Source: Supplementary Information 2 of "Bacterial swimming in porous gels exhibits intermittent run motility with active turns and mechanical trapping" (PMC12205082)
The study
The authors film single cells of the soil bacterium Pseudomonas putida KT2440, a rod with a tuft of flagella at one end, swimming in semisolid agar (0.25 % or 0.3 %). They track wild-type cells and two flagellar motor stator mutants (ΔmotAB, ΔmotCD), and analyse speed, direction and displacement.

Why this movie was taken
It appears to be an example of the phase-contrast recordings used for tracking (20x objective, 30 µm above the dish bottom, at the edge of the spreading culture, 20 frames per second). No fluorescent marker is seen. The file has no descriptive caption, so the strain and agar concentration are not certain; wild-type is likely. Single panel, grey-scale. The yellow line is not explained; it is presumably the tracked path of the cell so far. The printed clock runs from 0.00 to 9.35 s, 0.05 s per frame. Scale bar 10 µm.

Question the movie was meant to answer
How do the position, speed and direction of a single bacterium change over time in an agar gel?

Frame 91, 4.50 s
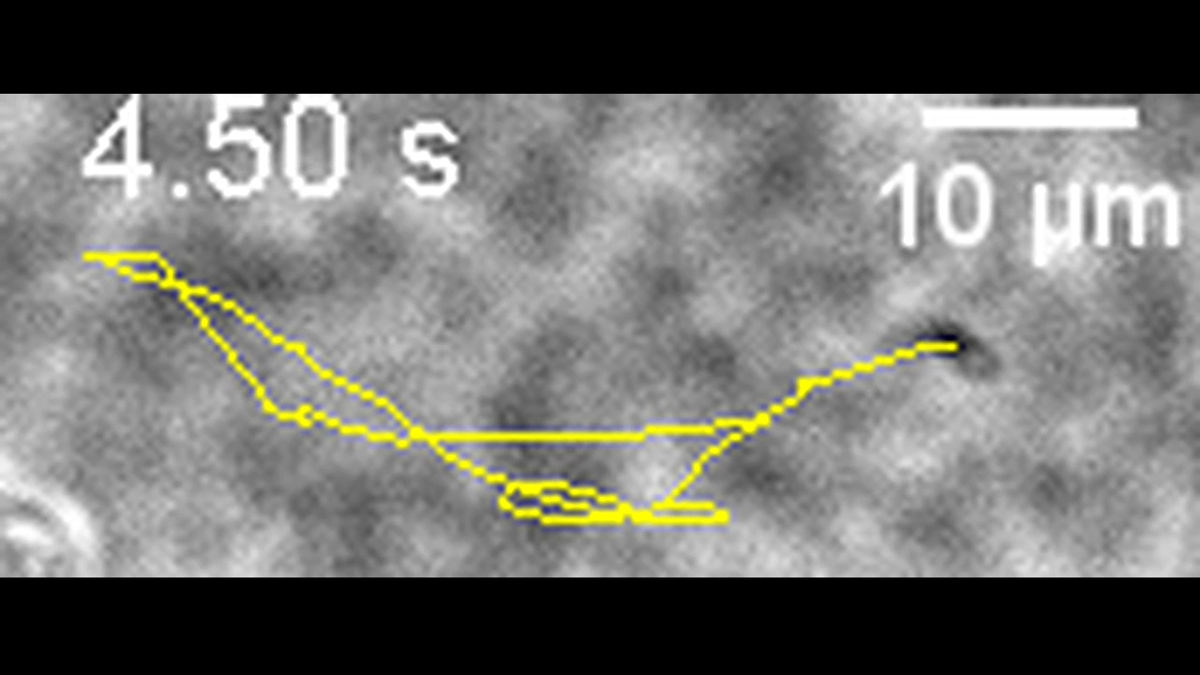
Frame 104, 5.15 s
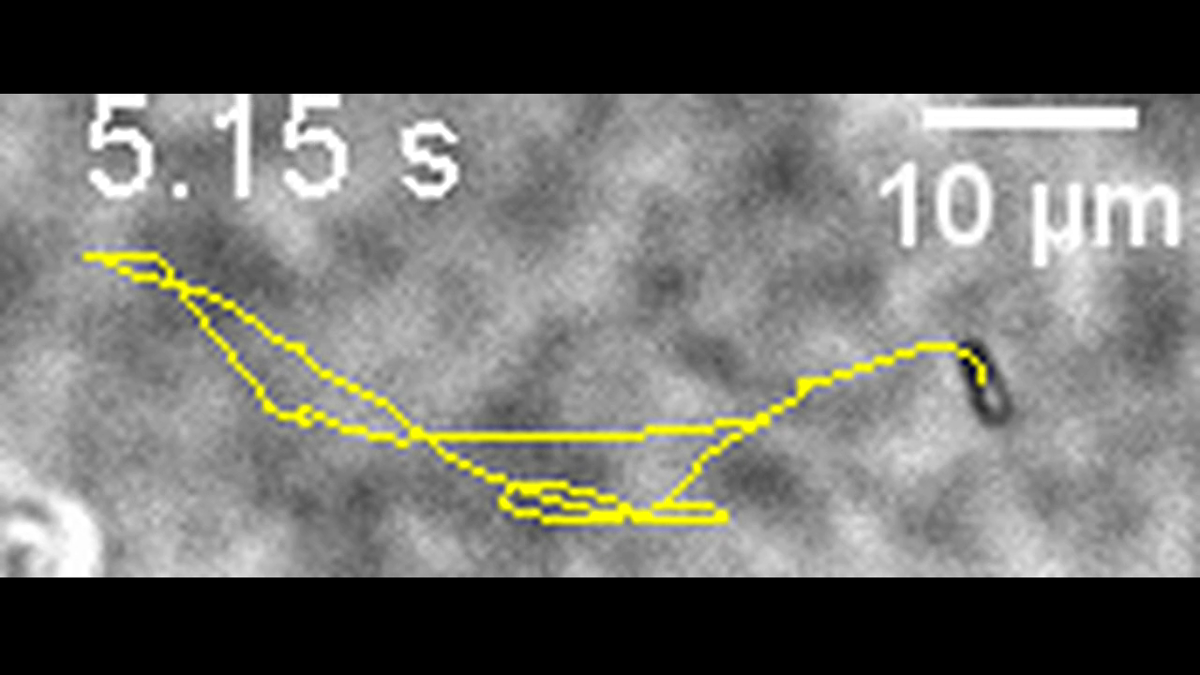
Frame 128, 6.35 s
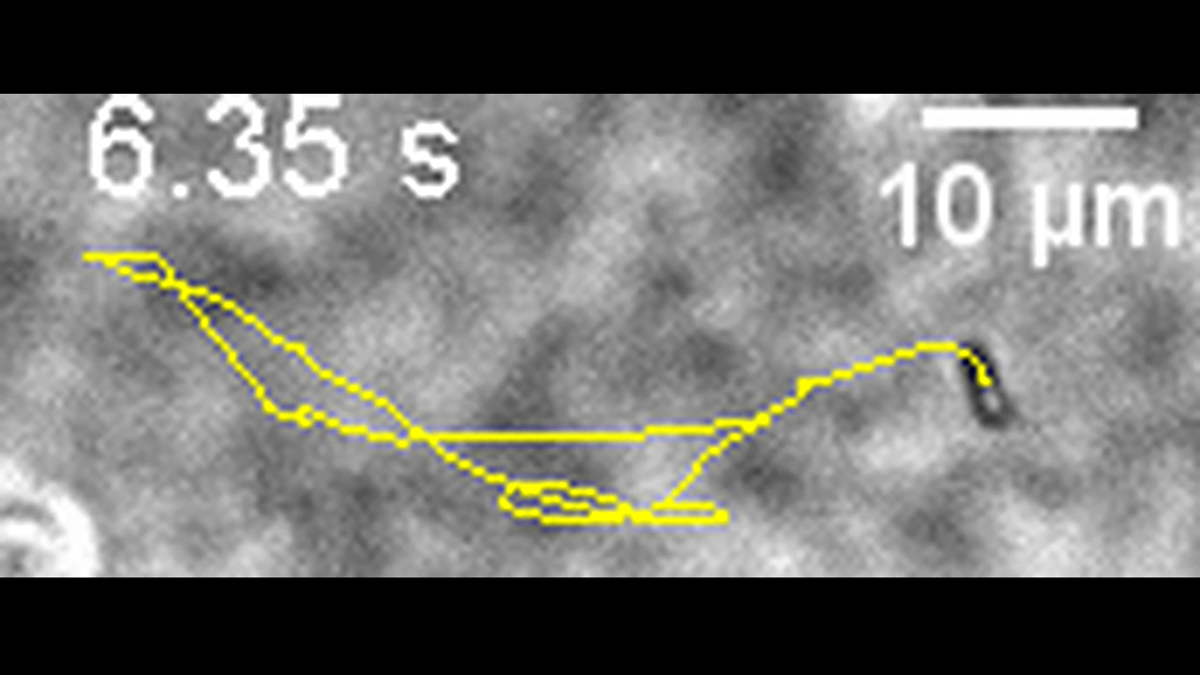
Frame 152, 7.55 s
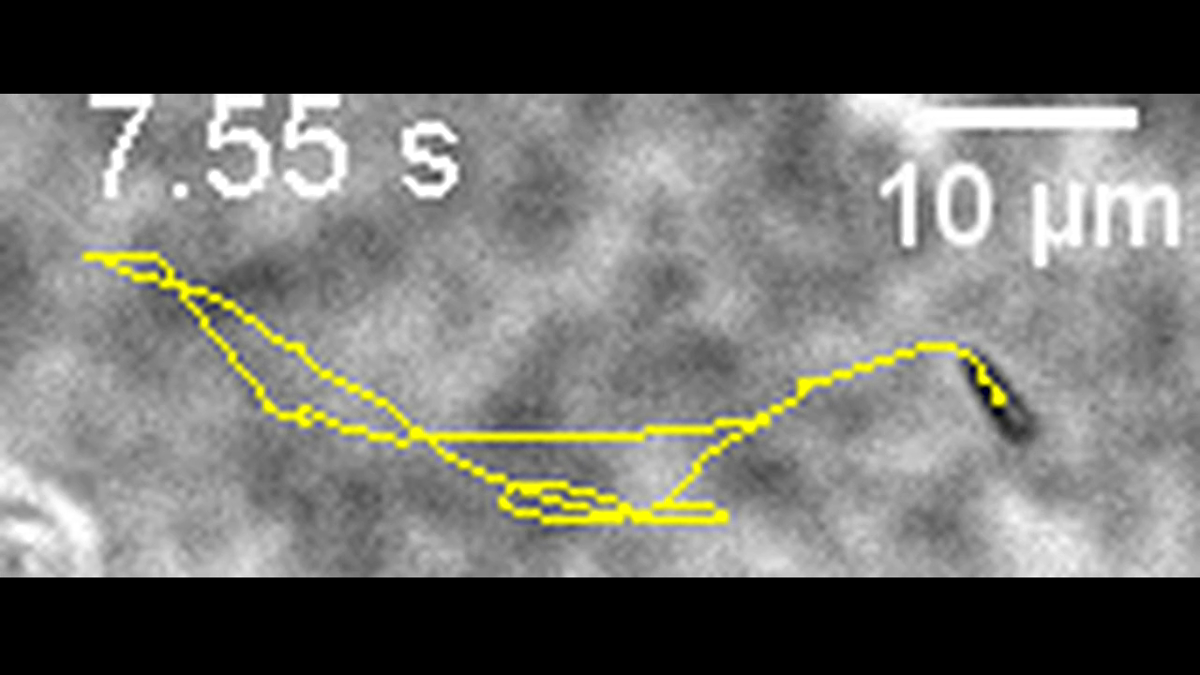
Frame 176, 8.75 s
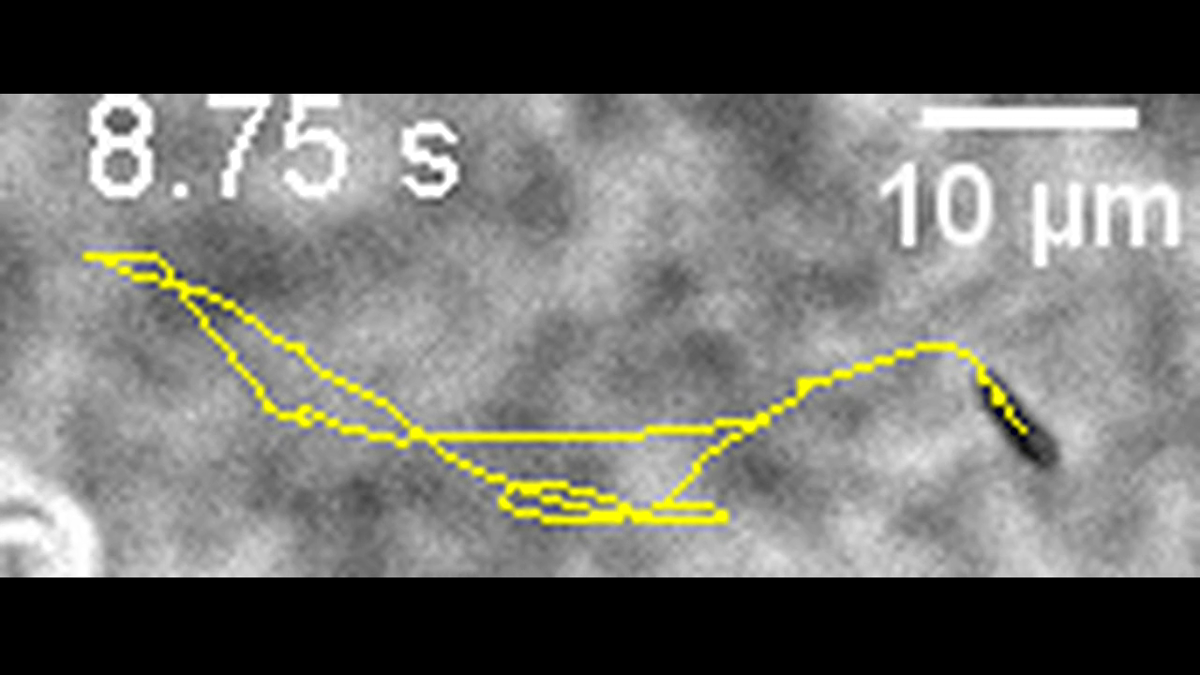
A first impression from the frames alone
The long trap appears open at the back, yet the cell takes over 4 s to use that exit. The cell is held from about 4.60 to 8.85 s, then backs out about 3 µm within 0.1 s, almost without turning. By 9.05 s its former rear pole lies roughly 1.5 µm beyond where that pole sat during the stall, so space behind it was probably available. Earlier stalls that ended in reversal lasted about 0.1–0.3 s. Inference: the time in this trap may have been set by waiting for a motor switch, or by a snagged tuft, rather than by the pore being closed on all sides. The alternative is that the small forward slide at 8.40–8.55 s loosened the rod and only then made retreat possible. Random switching could also give one long wait.

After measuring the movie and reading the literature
Trapped bacterium backs out after four-second wait
A swimming soil bacterium stuck in agar for about four seconds, after two sudden forward shifts, slid out tail-first in a tenth of a second, which fits the known idea that such cells often stay wedged until their flagella change how they push, although this movie cannot show the flagella.

What could not be tested comes first: flagella are not labelled, the gel is seen in one plane, and there is no switch-less strain. So the cause of the wait is inference, from one event in one cell.

What is seen: the cell bends sharply to the right (frames 90-92) and is arrested from 4.60 to 8.85 s. It then leaves tail-first, 2.9 µm in 0.10 s with under 3 deg of turning. Drift and repeated frames are excluded.

The arrest is not one uniform wait. At about 6.40 s the body swings 11-12 deg, and at 8.45-8.50 s it slips forward by about 1.4 µm at the rear pole. It leaves 0.35-0.4 s later. The rear pole then lies 1.4, 2.1 and 3.3 µm behind its places in the three holds. The cell did not take its entry lane: after a brief pause it used another corridor. So open space behind is shown for one or two micrometres only, and only at the time of exit; that it was open throughout is inferred from the body having just swept it. In the first two holds the body hardly moves beyond static noise; in the third there is a suggestive backward creep.

Does it repeat? Of 12 timed stalls of at least 1 s in three other movies, 5 end with a turn of at least 135 deg, 4 end forward and 3 lie between. The best match waits 2.8 s and then returns along its own entry path. But the longest stall, 5.2 s, ends forward. Reversal is thus a common release, not the release. For this cell, reversed thrust at exit is likely (about 0.85); that waiting for it set the duration is about as likely as not (0.45), with loosening by the forward slip as the main rival.

Nor is it new. The source authors say that cells free themselves 'often via a reversal', compare mean trap time with mean run time in liquid, and argue for an actively initiated turning manoeuvre. Mean dwell times of 2.07 and 3.63 s with a long tail make 4.25 s ordinary; long events peak at 180 deg, whatever the cutoff. Figs 4 and 5 do not bear on traps. Flagellar imaging in soft agar already shows stuck cells escaping after a motor switch, at times without turning the body; in a jammed hydrogel a bundle spun for 16 s before unbundling.

Verdict: real event, oversimplified description, known explanation. Only the order, forward slip and then retreat, is unreported here, and n is one.

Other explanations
1. The forward slide at 8.45-8.50 s (or the swing at 6.40 s) loosened the rod and only then was retreat possible: about 0.3. For: 1.4 µm slide, 0.35-0.4 s before the jump. Against: it took the cell deeper, and the retreat re-used the axis of holds 2 and 3. May act together with a reversal.
2. Snagged or wrapped tuft without useful thrust: about 0.15. For: little movement in holds 1-2. Against: two forward shifts imply thrust. Unlabelled, so untested.
3. Elastic recoil started the retreat: about 0.05. For: suggestive backward creep of 0.26 µm in hold 3. Against: a swimming-speed exit followed by a run.
4. Artefact (drift, splice): about 0.02, rejected by; focus change is real but does not create a 2.9 µm shift.
5. Chance only (one long draw from a broad dwell-time distribution) is compatible with all of these and is not excluded.

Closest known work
Nearest, opened: PMC5703839 (passages): multi-flagellated bacteria in soft agar, flagella filmed at 193 fps; stuck several seconds in dead ends, escape after a CCW to CW switch, sometimes 'the body maintains the same orientation, but the direction of motion is reversed'. Same event with the cause seen; differs in flagellation (not a polar-tufted P. putida). Left as new here: only an unlabelled P. putida example with two forward shifts before the retreat.
PMC12205082 (source, opened): same idea for P. putida from statistics; no single-trap analysis.
PMC6502825 (opened, passages): E. coli in jammed hydrogel, bundle kept turning about 16 s in a trap against a 2 s mean free run; escape on unbundling. Says confinement itself suppresses unbundling, which goes against a free-running switch clock.
PMC13188907 (opened, passages): P. aeruginosa in soft agar, pause durations largely independent of agar concentration, attributed to intrinsic mechanisms.
PMC9765564 (opened, passages): P. putida in agar; stuck cells reorient to escape; wrapped mode as escape strategy.
PMC5711944 (opened, passages): push, pull, wrapped modes; pull-to-wrapped needs no change of rotation sense.
Abstract only: PMC7326100 (jammed E. coli back out, with or without motor switching), PMC8648790 (run-reverse simulation).

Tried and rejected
Dark-blob tracking lost the main cell after frame 72 and the other5 cell after frame 55; those rows (5.85 s, 10.5 s) were discarded, and the main trap rests on a check. Both other3 tracks end in identical rows after about frame 281, so the first track had jumped to the second cell; those late rows were not counted, and the 12 long stalls used were re-checked by eye. A check segmentation failed in frames 91, 93 and 94 (caught the scale label); not used. New-track-pixel timing was too noisy because of compression. Jitter as a test for hidden motor switches has no positive control for a switch; at 20 fps it cannot prove that the motor did not switch. My first draft said that only reversal-type examples in 3 of 4 movies repeat it; after counting this is narrowed to 5 of 12 long stalls in 2 of 3 timed movies.

